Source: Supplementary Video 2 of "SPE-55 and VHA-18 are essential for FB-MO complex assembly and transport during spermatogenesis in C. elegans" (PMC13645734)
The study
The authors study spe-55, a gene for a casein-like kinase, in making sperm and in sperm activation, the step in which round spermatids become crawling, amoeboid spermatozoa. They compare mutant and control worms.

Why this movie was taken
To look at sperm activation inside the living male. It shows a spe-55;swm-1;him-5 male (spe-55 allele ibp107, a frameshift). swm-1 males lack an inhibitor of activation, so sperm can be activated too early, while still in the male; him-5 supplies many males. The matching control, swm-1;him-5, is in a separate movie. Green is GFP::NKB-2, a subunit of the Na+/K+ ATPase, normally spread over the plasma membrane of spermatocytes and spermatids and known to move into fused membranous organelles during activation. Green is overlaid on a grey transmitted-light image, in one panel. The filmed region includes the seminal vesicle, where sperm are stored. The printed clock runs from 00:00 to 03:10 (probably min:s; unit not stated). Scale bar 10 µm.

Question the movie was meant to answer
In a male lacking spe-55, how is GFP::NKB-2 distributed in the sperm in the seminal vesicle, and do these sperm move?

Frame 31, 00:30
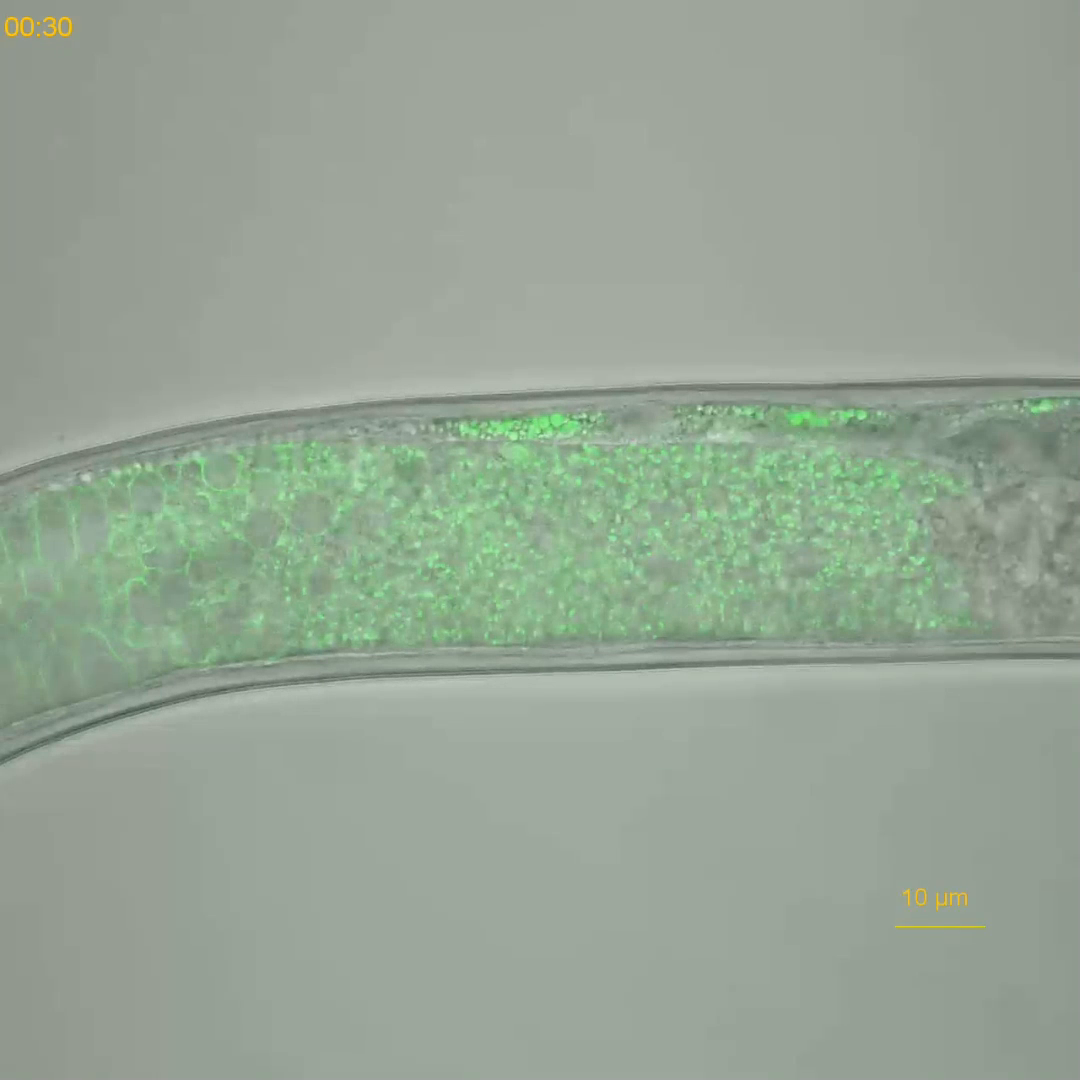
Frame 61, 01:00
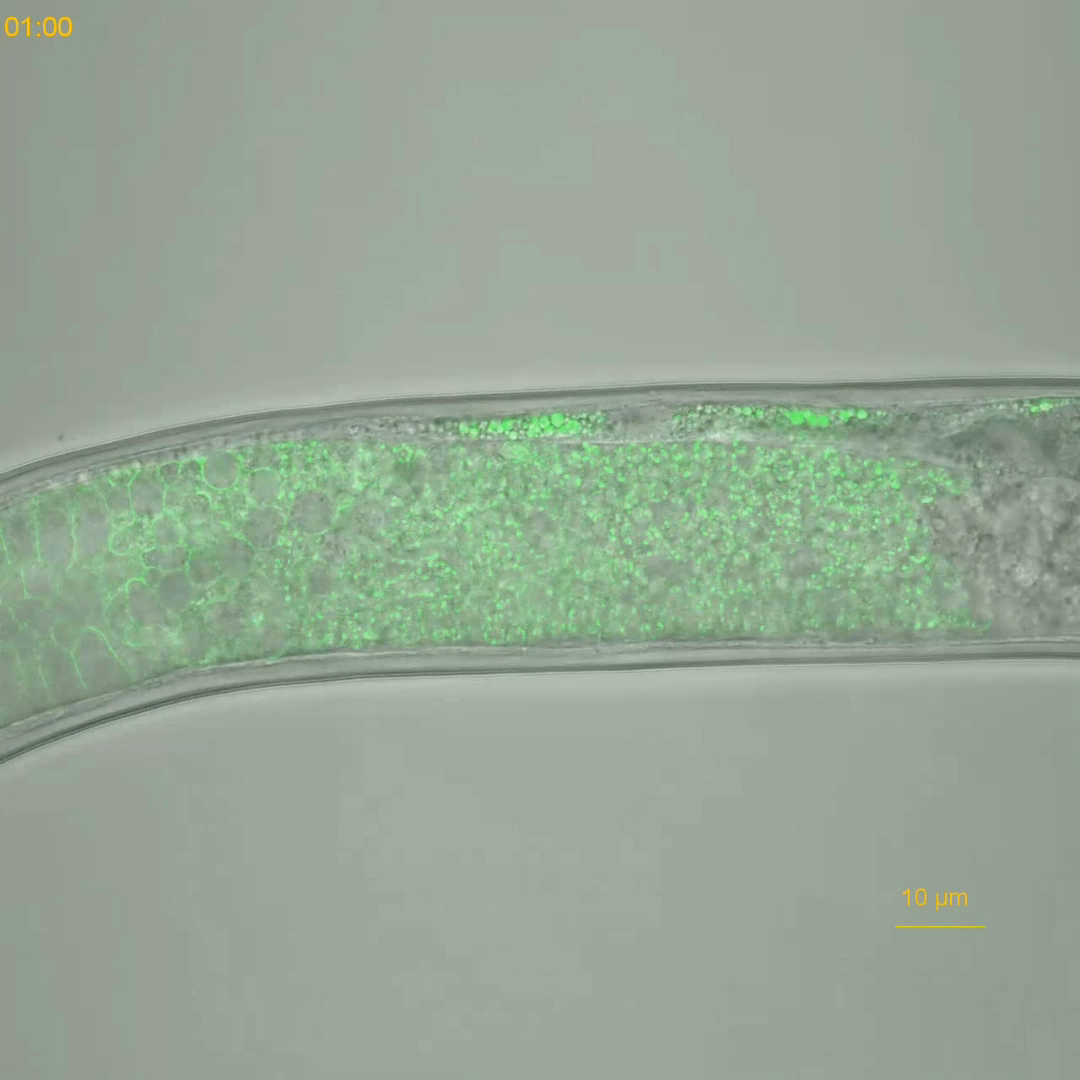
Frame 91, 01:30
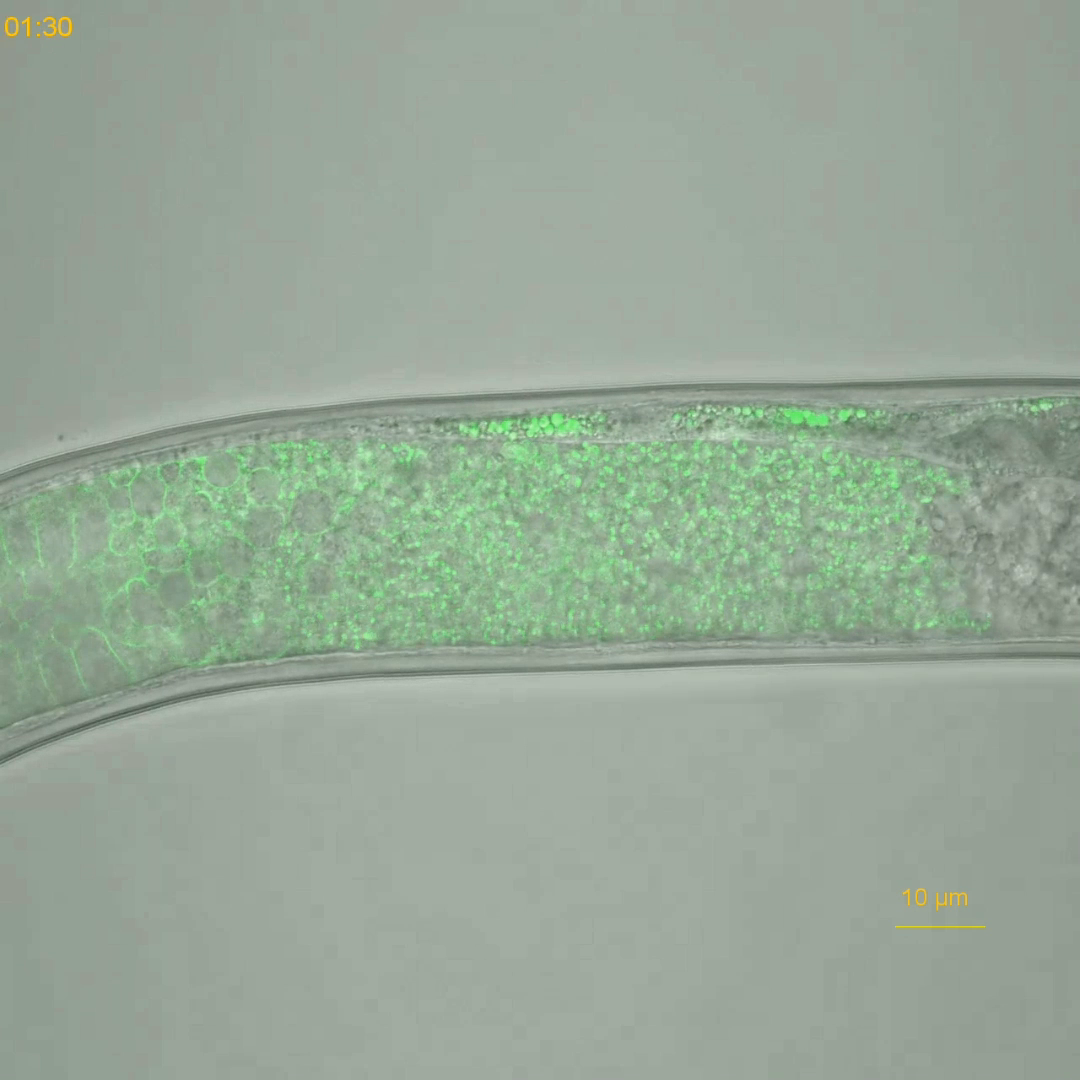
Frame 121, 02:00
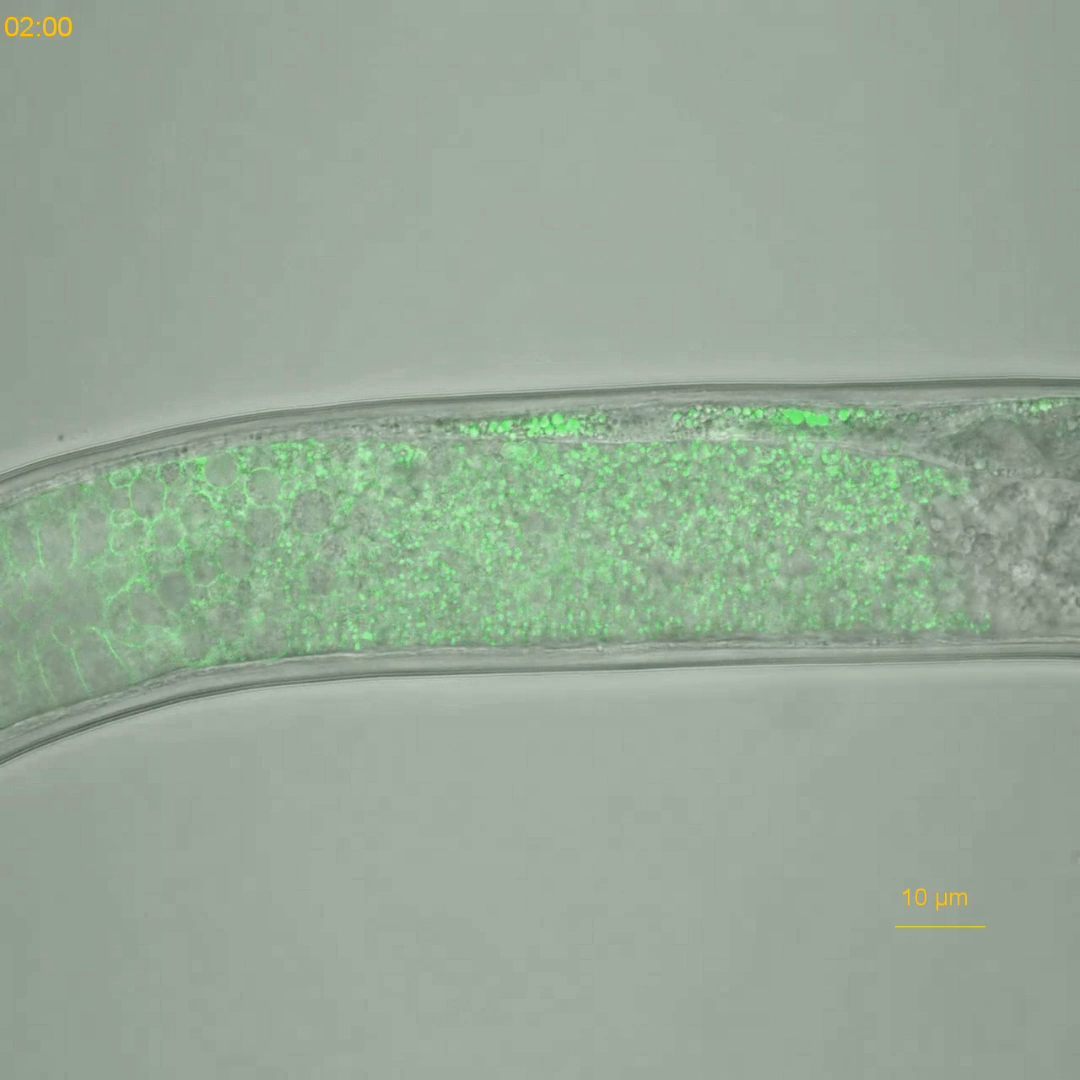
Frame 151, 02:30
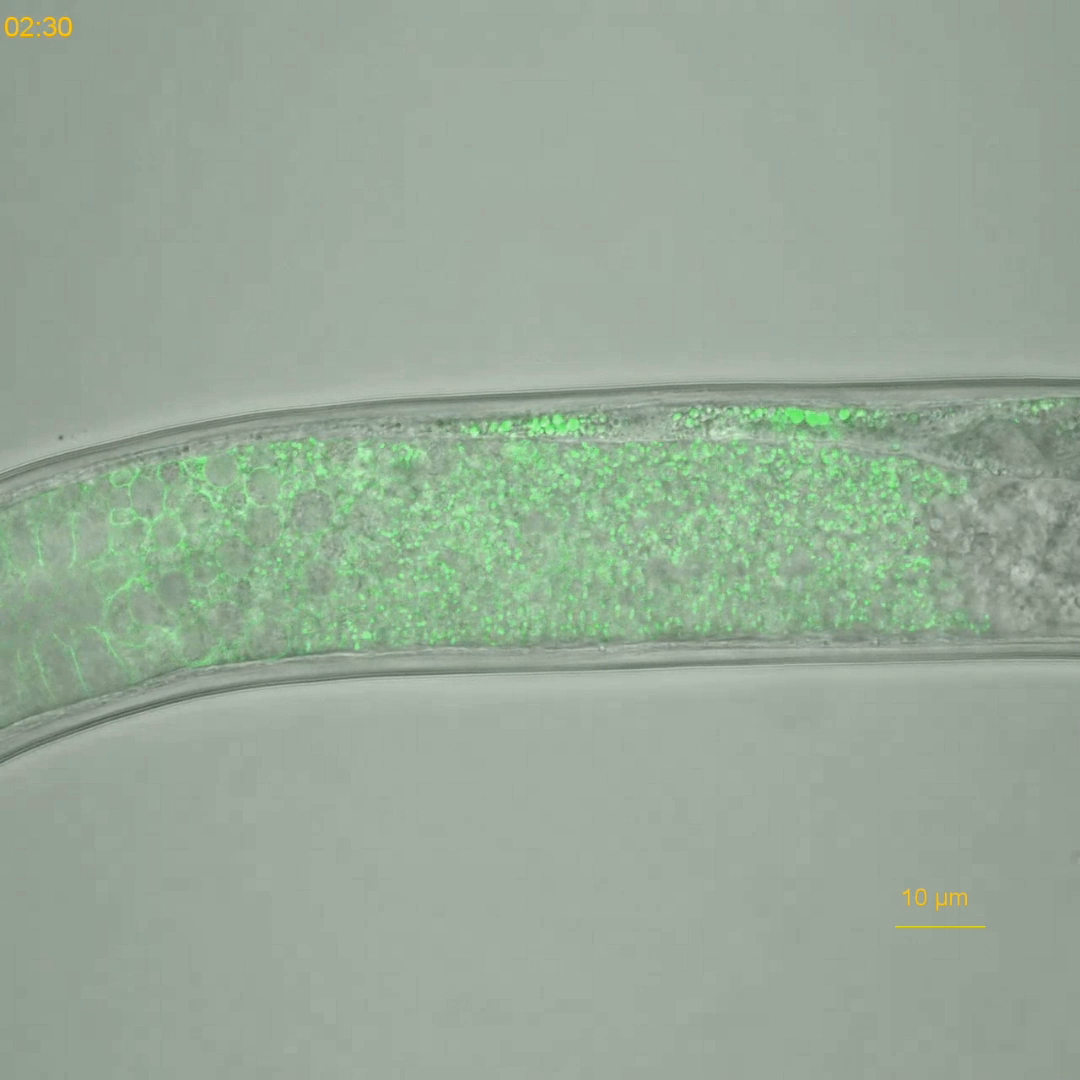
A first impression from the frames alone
NKB-2 is in spots and arcs, as expected for activated sperm, yet the sperm do not crawl. Frames: stored sperm carry NKB-2 in discrete spots and short arcs while outlined germ cells in the same view keep continuous label, and the sperm arrangement can be followed for about 2.5 minutes without sustained crawling. Established: NKB-2 moves into fused membranous organelles during activation, and crawling needs the MSP pseudopod. Inference: without SPE-55 the secretory branch of activation may run while the motility branch fails, so this kinase could act after, or in parallel with, organelle fusion. Alternatives are misplaced NKB-2 without fusion, and mechanical restraint by packing. Sampling at the printed 10 s steps could miss brief pseudopods.

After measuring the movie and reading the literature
Spotted spe-55 sperm stay still: already reported
Sperm stored in one male lacking the kinase SPE-55 carry the spotted label of partly activated sperm and do not crawl over 50 seconds, which the source paper already reports, but the compressed control film cannot serve as proof that normal sperm move more.

When a nematode sperm is activated, membranous organelles fuse with the cell surface and a pseudopod built of major sperm protein (MSP) lets the cell crawl. NKB-2 normally outlines the cell and gathers into fused organelles. The first reader saw spots without crawling in a spe-55;swm-1 male.

What weakens it first. Stillness for 2.5 min is not established: at 150 s only 57% of sperm tiles match and 10% of those moved over 1 um; gut and germ cells lose correlation too, so drift or focus contributes. The control film is not a valid positive control either. It plays five times faster (16.5 against 3.2 min in 200 frames), its picture is nearly frozen within 10-frame blocks (r 0.997), and it jumps at each refresh (0.921). At 50 s, 0 of 300 control tiles moved over 1 um, but true motion may be lost.

What holds, in one male. At 50 s, 0 of 1,122 sperm tile comparisons moved over 1 um; the matching recovers 51 of 51 artificial 1-um moves. Images are 10 s apart, so brief pseudopods could be missed. Label is spotted in stored sperm and continuous in germ cells in 3 of 3 frames: 8-15% against 33-55% of green area in objects over 3 um. Spots cannot be assigned to single cells. Fusion, pseudopods and cause are untested in the movie.

The paper already says this. Its text and caption (N = 5 worms) report immotile, incompletely activated sperm with polarized NKB-2. Fig. S2B shows that without the swm-1 mutation spe-55 male sperm keep continuous outlines, so the spots follow triggered activation rather than general misplacement. Dissected sperm have almost no pseudopods (legend only), FM1-43 shows some fusion, and MSP fails to form fibrous bodies.

The reader's mechanism is partly right. Fusion and motility differ in severity, but fusion is not intact: about 6 fused organelles against 18 by NKB-2, about 8 against 17 by dye (read from plots). SPE-55 acts at fibrous-body assembly in spermatocytes, before activation. Why fusion is weak remains open.

Nearest other paper opened: spe-60 kinase mutants, with normal fusion and defective pseudopods. In the uterus, mutant clusters stay near the vulva in frames viewed, though tile displacement there was 46% against 64% in control and had no drift control.

Verdict: observation partly confirmed, interpretation partly supported, already in the source paper. Only a caveat about one film pair is left.

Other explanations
1. NKB-2 misplaced without fusion: about 5%. For: spots alone do not prove fusion in this male. Against: outlines are normal in spe-55 males without swm-1 mutation; FM1-43 shows fused organelles in isolated mutant sperm.
2. Packing alone restrains motile sperm: about 5%. For: this movie cannot exclude it; the control also moves little. Against: paper's dissected sperm lack pseudopods; mutant sperm in the roomier uterus stay near the vulva in frames viewed.
3. Compression hides motion: about 50% that it affects what both vesicle films show, but under 5% that it explains the phenotype, which rests on dissected sperm too. For: frozen blocks in the control. In the mutant each picture is held for the 10 s step, so the same test cannot be applied.
4. Levamisole mounting stills sperm: under 5%; not tested; applies to both genotypes.

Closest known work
PMC13645734 (source, opened): same strain, movie and conclusion. The reader's tests were done except electron microscopy of fused organelles, which I did not find.
PMC12436626 (SPE-60, opened): nearest other paper; kinase mutant with normal FM1-43 fusion, short abnormal pseudopods and immotile sperm. Differs: fusion is normal there, reduced in spe-55.
PMC10136096 (review, opened by search words): DDI-1 compounds block pseudopods, not fusion.
PMC8527485 (SPE-6), PMC3219610: seen in search only, not opened.
Left as new: nothing biological; only the caveat about the two films.

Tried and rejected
Motion script failed once on a library argument, rerun in a check. Raw frame differences were rejected as a motion measure (encoder refreshes). Late correlation loss in the mutant was not read as crawling because other tissue loses it too. 'Control sperm are really no more mobile' was rejected after the frozen-block test. Uterus tile displacement (64% control, 46% mutant) was not used: small tiles, contractions, no negative control. Assigning spots to single sperm was not possible.

